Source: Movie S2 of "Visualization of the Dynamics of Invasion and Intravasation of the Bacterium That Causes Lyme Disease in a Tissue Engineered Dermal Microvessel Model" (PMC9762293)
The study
The authors inject GFP-labelled Borrelia burgdorferi, the Lyme disease spirochete, into a type I collagen matrix beside an engineered human dermal microvessel, and use live confocal imaging to follow how the bacteria move in the matrix and interact with the vessel.

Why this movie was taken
It is the comparison condition for the collagen matrix. B. burgdorferi (B31-A3 GFP strain) are in 1% methylcellulose solution, a viscous medium commonly used to study their swimming in vitro, which the authors call "2D". There is no collagen and no vessel. Green is GFP in the bacteria, typically 10–20 µm long and about 0.3 µm wide. Single panel; bacteria can move in and out of focus. The printed clock (mm:ss) runs from 00:00 to 13:31 over 488 frames, about 1.7 s per frame by that clock; the legend says about 15 min and the text gives 1 s steps for tracking. Scale bar 100 µm.

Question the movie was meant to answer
How do individual bacteria move in this solution, in speed, path and direction over time?

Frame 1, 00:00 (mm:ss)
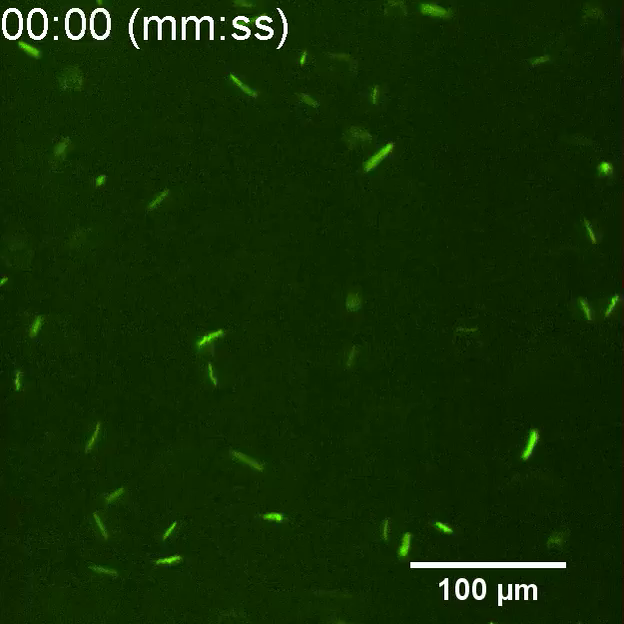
Each *Borrelia burgdorferi* here is a self-contained swimming machine: a long, thin cell cylinder with bundles of flagella anchored near both poles and enclosed in the periplasm, beneath the outer membrane. Work on this species shows that these flagella rotate against the cell body and send a roughly flat wave along it. When the motors at the two ends turn in opposite senses, as seen from outside the cell, the waves push it lengthwise. When they turn in the same sense, it flexes with little net progress, and swapping both senses reverses it without a U-turn. Methylcellulose resists the wave, giving it something to push against, but offers no collagen fibres to squeeze between or bind. The movie therefore probes swimming set mainly by the motors and the viscous medium.

At the start, about three dozen GFP-expressing spirochetes lie dispersed as single cells, pointing in many directions with no shared alignment. Most in-focus cells span roughly 15–20 µm, and a few have a kinked outline, consistent with the body wave. Short, bright spots are probably cells tilted along the optical axis, and hazy ones lie above or below focus, so the population occupies depth despite the "2D" label. One frame cannot show which cells are swimming.

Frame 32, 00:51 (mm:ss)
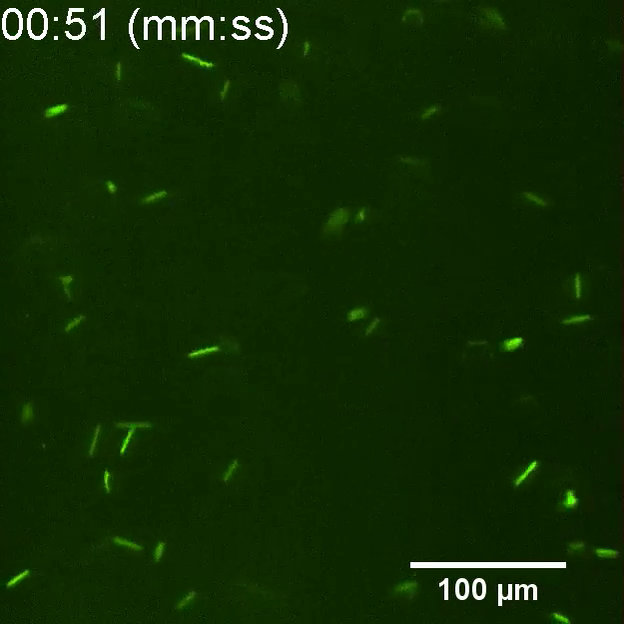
The spirochetes are swimming, but individually and at very different rates, as expected if each cell's motors set its own direction. In the lower left half, one cell travels lengthwise for a net ~75 µm (about 1.5 µm/s), pausing once while its path curves gently. Near the upper centre, another appears to slide ~60 µm along its axis in 35 s, losing focus, then back up partway along the same line without a U-turn. That fits both polar motors switching sense together, though the motors themselves are not resolved.

Other cells gain little ground. Near the right edge, one becomes short and bright at 00:08, then straightens along a new heading by 00:17; the bright lower-right cell kinks at 00:17 and ends only ~20 µm away. These probably are flexing episodes that reorient the cell, although tilting in depth could also shorten its outline. Several neighbours barely move, which argues against bulk flow carrying everyone. Cells entering focus show that swimming or drift continues in depth, so these in-plane speeds are minimum estimates.

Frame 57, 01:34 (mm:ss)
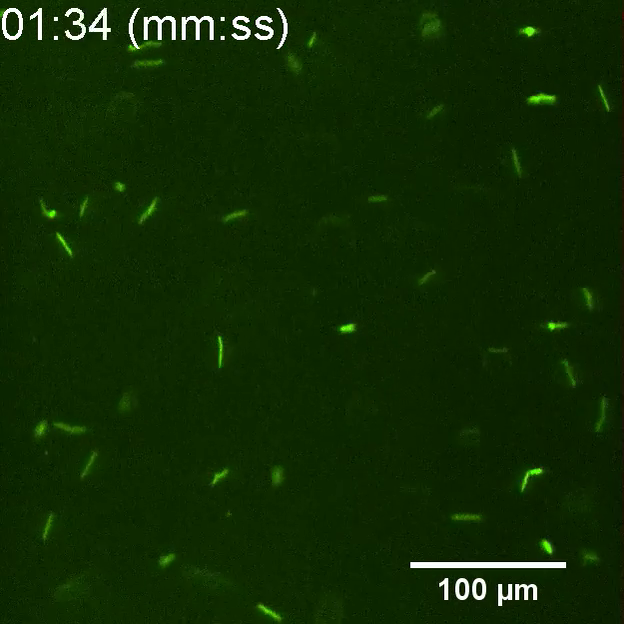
Several spirochetes are alternating between holding station, bending and running, so the cell body itself does the steering. Left of centre, one straight cell stays nearly in place until 01:14, kinks by 01:20, then straightens along a heading roughly 80° away, with a net shift of only ~10 µm. The bright lower-right cell likewise gains almost no ground, then curves at 01:27 and is sharply bent near mid-body by 01:34. These in-plane bends support the flexing I could only suspect earlier, probably both flagellar bundles turning in the same sense.

Sustained running is just as evident. At left, one cell swims ~115 µm up and to the right in 40 s along a gently curving path, at ~3.5 µm/s at first and ~2 µm/s by the end, with no stop or reversal. Flexing can also give way to a run: the cell beside the bright one, with a swollen-looking end at 01:14, straightens and travels ~40 µm in 20 s. Another entering from below starts near 1.5 µm/s, slows as it turns, then backs up ~6 µm along its new axis. Nearby cells hardly move, so each cell seems to switch on its own schedule.

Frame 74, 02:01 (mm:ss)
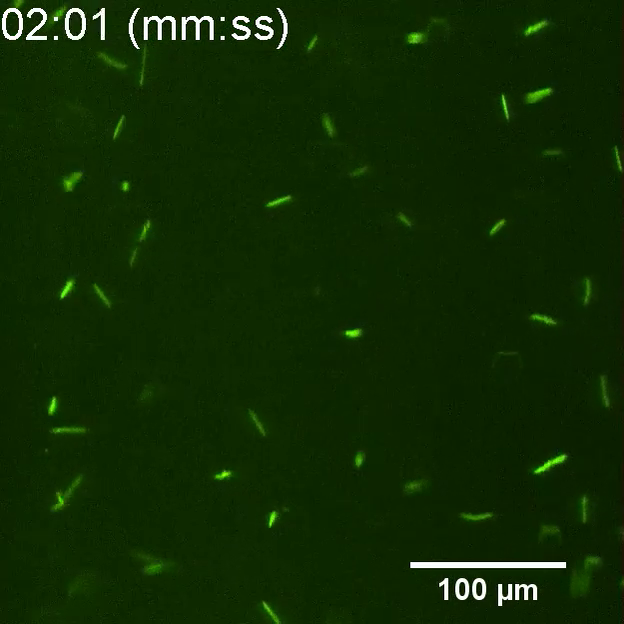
Swimming spirochetes are showing that a run need not be steady, and that flexing does not always turn the cell. Left of centre, one cell pivots slightly and then advances ~50 µm along its axis. It exceeds 3 µm/s between about 01:38 and 01:47, slows to ~1 µm/s and stops by 01:57, staying straight. Its polar motors probably slowed or lost the opposed rotation that drives progress.

A cell above it runs at ~2 µm/s, stalls from 01:44, kinks at 01:51, then resumes its old heading. By contrast, the sharply bent cell at far left arches again and straightens on a clearly different axis. The bent lower-right cell is straight by 01:38, yet creeps only ~15 µm.

At lower left, two separate cells, each ~20 µm long, approach from opposite sides. By 01:58 they lie tip to tip in one ~40 µm outline, and by 02:01 the lower one has crumpled against the other. Whether their tips have stuck, or they only overlap at different depths, cannot be told yet. Elsewhere a left-side cell passes right beside one rising into focus without a visible turn, so proximity alone need not redirect swimming.

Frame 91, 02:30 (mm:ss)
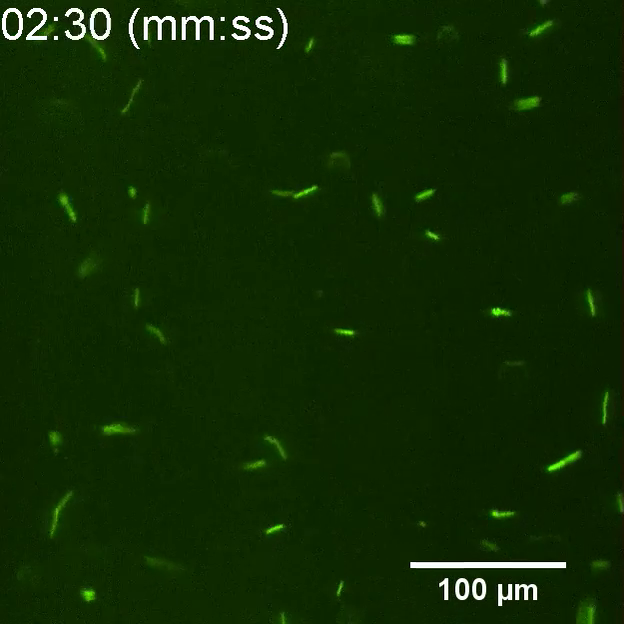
Runs and stalls still alternate on each spirochete's own schedule. In the upper right, one cell covers ~85 µm nearly lengthwise. It swims at ~4 µm/s until 02:11, the fastest sustained stretch noted so far, slows to ~1 µm/s by 02:25, then recovers to ~3 µm/s without reversing. A neighbour sits almost still while swinging its heading until 02:07, then runs ~45 µm the opposite way, slowing as it blurs out of focus. Their opposed travel points to self-propulsion rather than flow; motor output, or wave efficiency, probably varies within a run.

Below them, another cell advances at ~2 µm/s until 02:07, then nearly stalls by 02:17. By 02:30 its outline is shorter and visibly zigzagged, so a body wave can persist with little progress, probably during flexing, though tilt may add to the shortening. At upper far left, a cell straightens, folds again at 02:17 and reopens on a markedly different axis by 02:20: flexing again turns a cell with little net travel.

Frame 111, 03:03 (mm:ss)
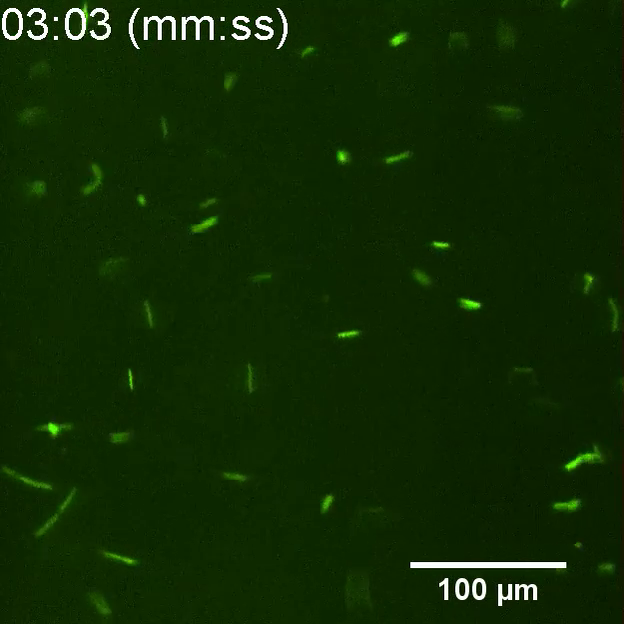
The spirochetes can hold a run far longer than a single glance suggests: the upper-right cell that slowed and recovered before 02:30 keeps going, swimming ~120 µm down and to the left in 33 s, at about 3–4 µm/s along a gently curving path. Since 02:01 it has covered ~200 µm without reversing. It brushes past a slower cell around 02:41 without slowing, which strengthens the view that proximity alone need not redirect swimming. Its polar motors probably kept opposed rotation throughout. Two cells lying end to end above centre separate in opposite directions at ~1.9 and ~1.5 µm/s. A neighbour near mid-field barely moves, so flow cannot explain this.

Others cycle between modes. At upper left, one cell bows and shortens, straightens by 02:47, runs ~30 µm, then hooks again by 03:03. The zigzag cell regains full length at 02:34 and shortens again by 02:41, gaining only ~18 µm overall; this favours repeated flexing, with tilt still possible.

At lower left, the two cells that met at 01:58 still form one ~40 µm line, which bends and straightens at their junction but hardly travels. At lower right, a cell approaches the bright one until their outlines overlap, perhaps only in projection.

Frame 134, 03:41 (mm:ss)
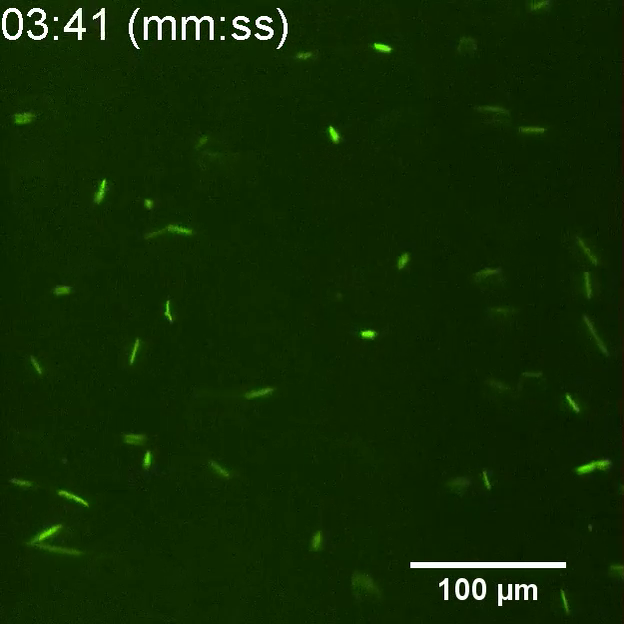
The spirochetes again show both how long a run can last and how sharply they can reorient without one. The cell last seen running down and to the left carries on straight across the left half, another ~130 µm at ~3.4 µm/s. Its one run now spans ~330 µm in 100 s, with a slowdown but no reversal. At upper left, a second cell swims ~115 µm almost straight in 38 s. It speeds up from ~2 to ~3.5 µm/s and crosses a neighbour's outline at 03:24 without slowing, though the two may lie at different depths.

Left of centre, another cell pivots ~75° between 03:10 and 03:24 while shifting only ~10 µm. The bright cell right of centre swings nearly perpendicular by 03:10, then blurs as it leaves the focal plane.

The end-to-end pair at lower left folds into a V about its junction near 03:35 and stays together, so each partner flexes while the tips hold. That makes chance overlap less likely than adhesion or entanglement.

Near the lower right, a cell runs at ~3.5 µm/s until 03:28, slows, then backs up ~8 µm along its axis by 03:41, a short reversal without a U-turn. The cell whose outline overlapped the bright one moves away at ~1 µm/s, so that encounter left no lasting attachment.

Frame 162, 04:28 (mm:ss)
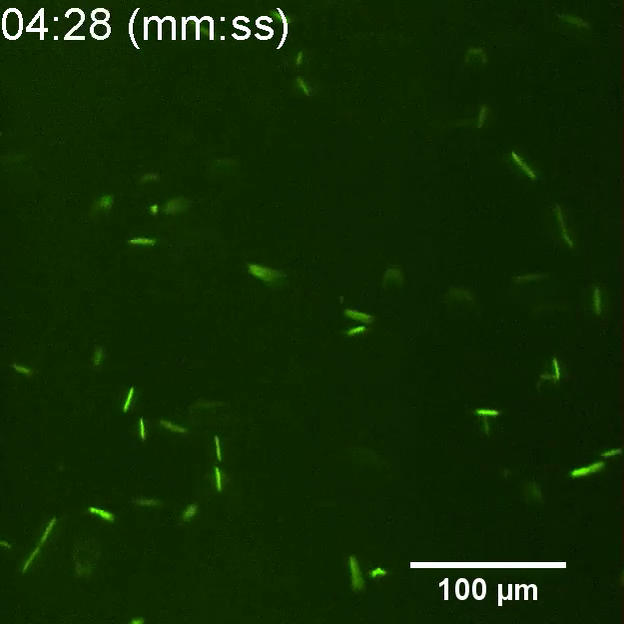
The spirochetes now show a run starting from near rest. Right of centre, a hazy cell drifts at under 1 µm/s until 03:57, then accelerates to ~3 µm/s and sharpens as it rises toward focus. It covers ~90 µm by 04:28, probably after its polar motors settled into opposed rotation.

Below it, another cell swims right at ~2 µm/s, while one entering from the edge crosses leftward at a steady ~3.3 µm/s; opposite headings again exclude flow. The rightward cell passes the long bright one without stopping. The bright cell kinks at 04:14 and is straight by 04:20 in almost the same place: flexing without travel or lasting reorientation.

Left of centre, a kinked cell straightens and runs ~90 µm, then comes alongside a slower cell at 04:14. By 04:28 the pair lies end to end. This resembles division, but two separate cells met, and nothing shows they are attached.

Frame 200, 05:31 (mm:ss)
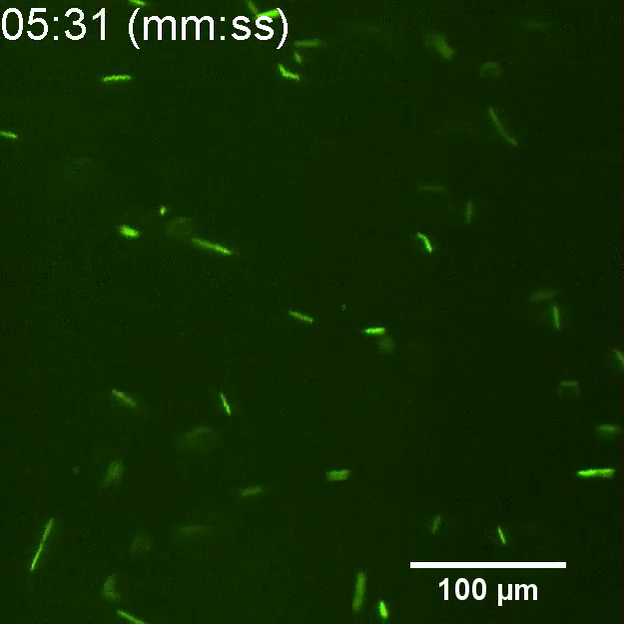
The spirochetes that lay end to end left of centre at 04:28 were not joined: by 04:38 they are ~55 µm apart. One continues away at ~2–2.5 µm/s, while the other stops within ~20 µm and mostly swings in place, so their motors acted independently.

Near mid-field, one cell shuttles along nearly one axis: ~16 µm left, back right, then ~30 µm left at ~2.6 µm/s by 05:21, and slightly back. This is the clearest repeated reversal so far; both polar bundles probably swap sense together. Its neighbour barely shifts.

In the upper right, a cell slows from ~2.5 to under ~1 µm/s over 63 s as it blurs, so runs can fade as well as stop. A nearby cell travels the opposite way. At upper left, another pauses around 05:05, then resumes its heading at ~2.5 µm/s.

At lower left, the pair that met tip to tip at 01:58 still forms a single ~40 µm line that bows, straightens and hardly travels. Holding together for three and a half minutes while both bodies flex favours adhesion or entanglement of their tips over chance overlap. Two cells pushing independently from one junction would also make little headway.

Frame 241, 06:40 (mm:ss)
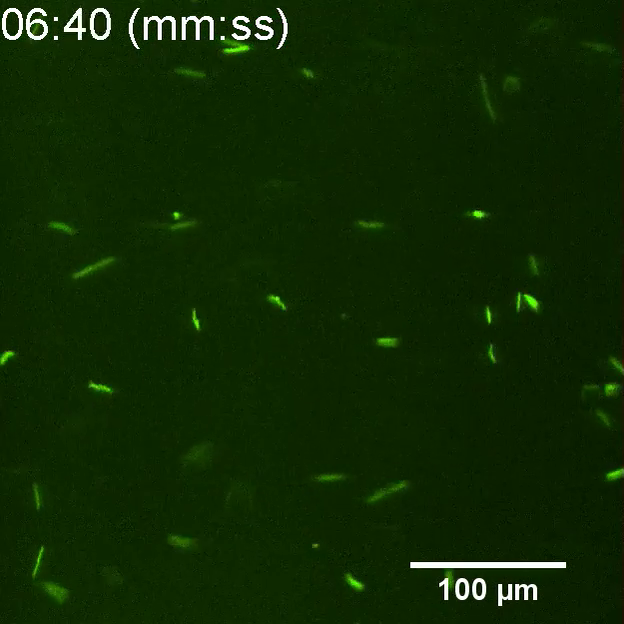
The two spirochetes joined end to end at lower left since 01:58 have come apart after more than four minutes. Their line still hinges sharply at the junction at 06:07, and by 06:15 there is a gap. By 06:40 two cells of ~20 µm lie with centres ~40 µm apart. The sequence looks like fission, but the partners were already separate ~20 µm cells before they met, so this ends an encounter rather than a division. Division would be rare here anyway, since doubling takes about 5–18 h in culture [PMC7851697]. The tips probably adhered or entangled, and the cells' own motility probably pulled them free.

Others keep swimming. At upper left, a ~30 µm cell travels left at up to ~3 µm/s, slows, backs up ~15 µm between 06:07 and 06:28, then runs left again ~27 µm, a repeated reversal without a U-turn. Right of centre, a cell covers ~45 µm from 06:17, slowing from ~3 to ~1.3 µm/s as it bends. The bright right-edge cell bows at 05:44 and is straight at 05:55 almost in place, again flexing without a run.

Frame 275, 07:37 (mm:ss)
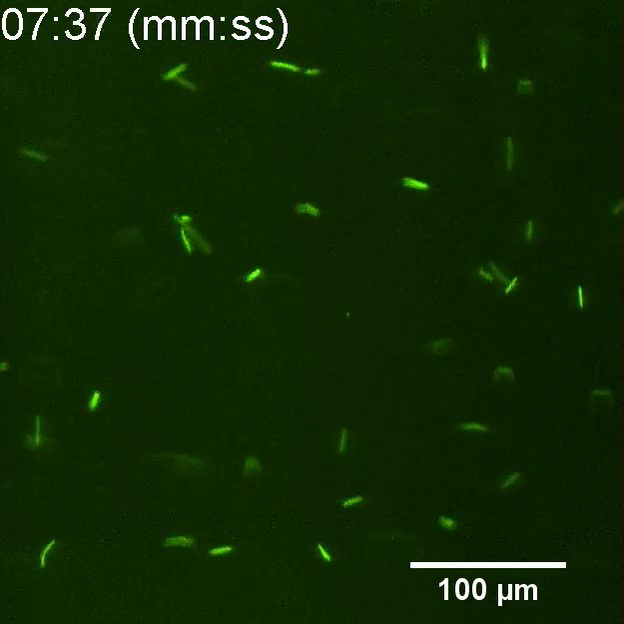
The two spirochetes released from the lower-left pair swim independently again. The upper one moves away at ~0.7 µm/s, while the lower bends and straightens nearly in place, leaving their centres almost 80 µm apart by 07:37. Both kept working motility through their long contact.

Below centre, three cells make long runs in different directions across the same area. One enters from the lower edge and swims ~120 µm upward at 1–3 µm/s, one goes ~115 µm to the left at ~2.5 µm/s for much of its run, and one goes ~100 µm to the right at ~2 µm/s before slowing. Their paths cross without a reversal, so each follows its own motors.

The clearest steering is at left: one cell hooks by 06:58, then straightens by 07:18 at roughly a right angle to its old axis, with almost no travel. It then creeps ~9 µm along the new axis. Right of centre, another stays put until 06:58, then runs ~55 µm leftward, building from ~0.9 to ~2 µm/s. Runs can therefore strengthen gradually as well as fade, probably through rising motor output or a better-formed body wave.

At upper right, a long cell shows a zigzag wave at 07:08 while gaining little ground; beside it, another runs the opposite way from its slight advance, at ~3.5 µm/s.

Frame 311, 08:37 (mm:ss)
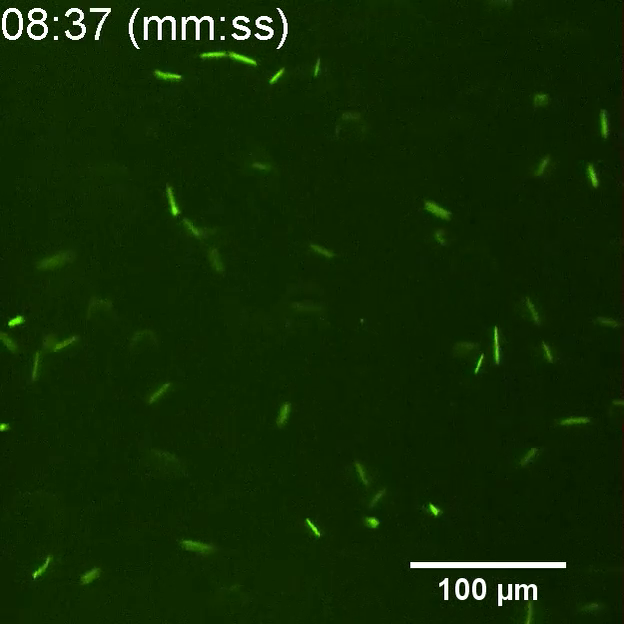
The spirochetes now show their longest, fastest and most clearly bidirectional swimming so far. From far left, one cell runs ~195 µm to the right and slightly down in 60 s without reversing, averaging ~3.3 µm/s and peaking above 4. Behind it, a dimmer cell appears at the left edge near 08:11 and covers ~155 µm by 08:37 at ~6 µm/s. Its polar motors probably held opposed rotation with a well-formed wave throughout.

Either end can also lead. Right of centre, one cell stays put until 07:47, runs ~40 µm up its axis by 08:07, then backs down ~90 µm at about 2.5–3.5 µm/s without an apparent U-turn. Near the top, another goes ~40 µm left, ~35 µm right, then left again ~20 µm, ending almost tip to tip with a neighbour. Comparable speeds both ways fit flagellar bundles at both poles, with the motors probably swapping sense together.

Beside the first reversing cell, a longer one travels ~120 µm downward in 60 s, building to ~2.5 µm/s, slowing to ~1.5, then reaching ~3.5 as it comes into focus, so output varies within one run. A third runs leftward at ~2 µm/s, but is zigzagged by 08:17 and then nearly stalls, probably switching to flexing.

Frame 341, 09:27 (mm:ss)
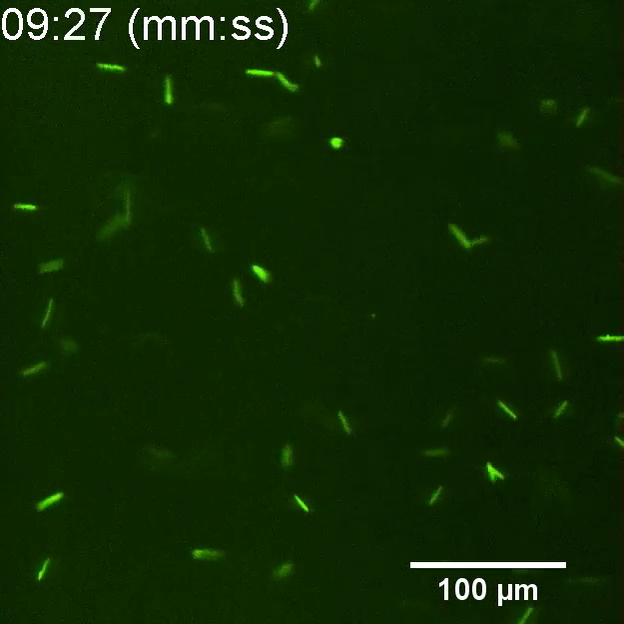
Two spirochetes carry their long runs through the middle of the field. The one that crossed from far left slows to ~1–2 µm/s, then builds to ~4 µm/s and gains ~155 µm down and to the right, bringing its run since 07:37 to ~340 µm without a reversal. The faster cell behind it gains ~245 µm in 50 s at ~5 µm/s and overtakes it around 09:10. By 09:27 the faster one looks forked, either folding as the run ends or overlapping an approaching cell. A tiny passive speck nearby shifts only ~8 µm in 50 s, so drift contributes little. Opposed motor rotation was probably sustained throughout these runs.

At upper left, a cell with one bright end runs ~70 µm, at ~3 µm/s at first, then mostly 1–2. That end always trails, so the cell never turned around. A neighbour holds ~2.6 µm/s for ~110 µm while sinking out of focus, so output can also be steady.

The tip-to-tip pair near the top stays touching or overlapping for most of a minute while shifting ~30 µm together, at one point lying side by side. After the four-minute pair at lower left, this is a second lasting end-to-end association; transient adhesion or entanglement is possible, as is coincident travel.

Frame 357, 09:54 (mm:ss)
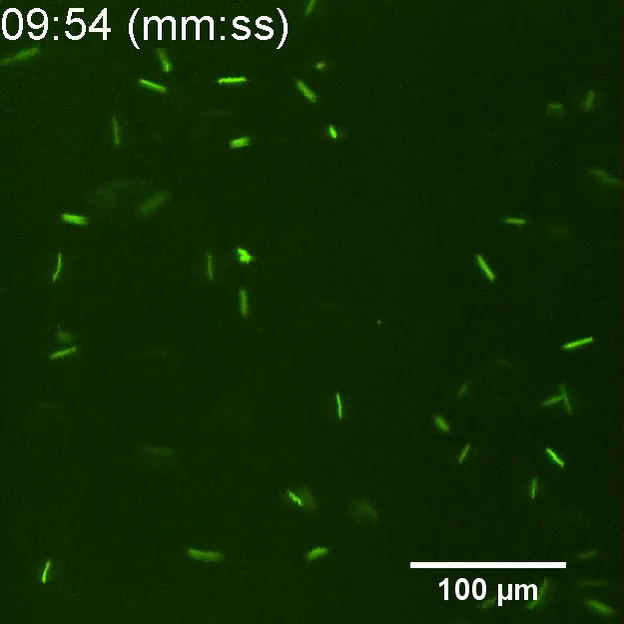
The spirochetes' close encounters in this interval end in separation. The forked cell resolves by 09:31 into two: the fast swimmer, which was neither folding nor ending its run, continues down at ~5 µm/s until it reaches the lower edge near 09:41, while the other leaves up and to the left at ~2 µm/s. Since appearing at the left edge near 08:11, the fast cell has covered ~500 µm in 90 s without a visible stop. A V-shaped pair in the right half crosses outlines, then parts, each moving ~25 µm. The tip-to-tip pair near the top also separates after about a minute together, leaving centres ~48 µm apart. Adhesion there remains possible, but it was reversible.

The cell that was overtaken slows from ~2 to under 1 µm/s, then recovers to ~2.5 on nearly the same heading, so its run weakened without a reversal.

Left of centre, a bright cell creeps ~13 µm, straightens by 09:40, kinks at 09:45 and crumples into a compact zigzag by 09:54 with almost no travel. This fits its polar motors losing opposed rotation and flexing the body, though tilt may add to the shortening.

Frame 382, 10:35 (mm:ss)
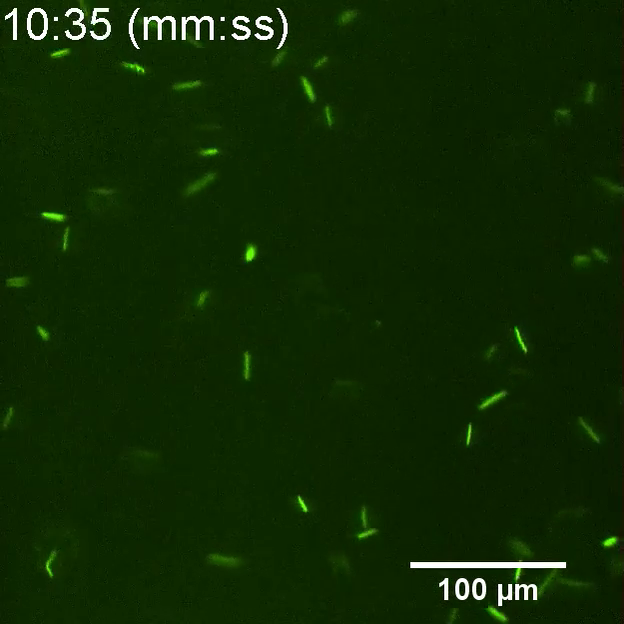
The spirochetes show that a run can be interrupted by flexing without losing its direction. In the right half, one cell advances ~50 µm, slowing from ~2 to under 1 µm/s, bends and stalls at 10:28, then by 10:35 is straight and has nudged forward again on nearly its old heading. Its neighbour swims at ~2.8 µm/s, almost stops at 10:14 with a bent end, then resumes leftward at 2–2.5 µm/s. Both fit a brief loss and recovery of opposed polar-motor rotation.

Near the top left, a cell shuttles along one axis: ~10 µm right, ~35 µm left until 10:28, then ~14 µm back, zigzagged at the end. Below mid-field, another holds ~1.8 µm/s for ~74 µm and ends beside a slower cell; contact is unproven.

The crumpled cell left of centre stays compact and bright for all 41 s. That is long for a passing flex, so I now give more weight to tilt along the optical axis, or a persistent fold.

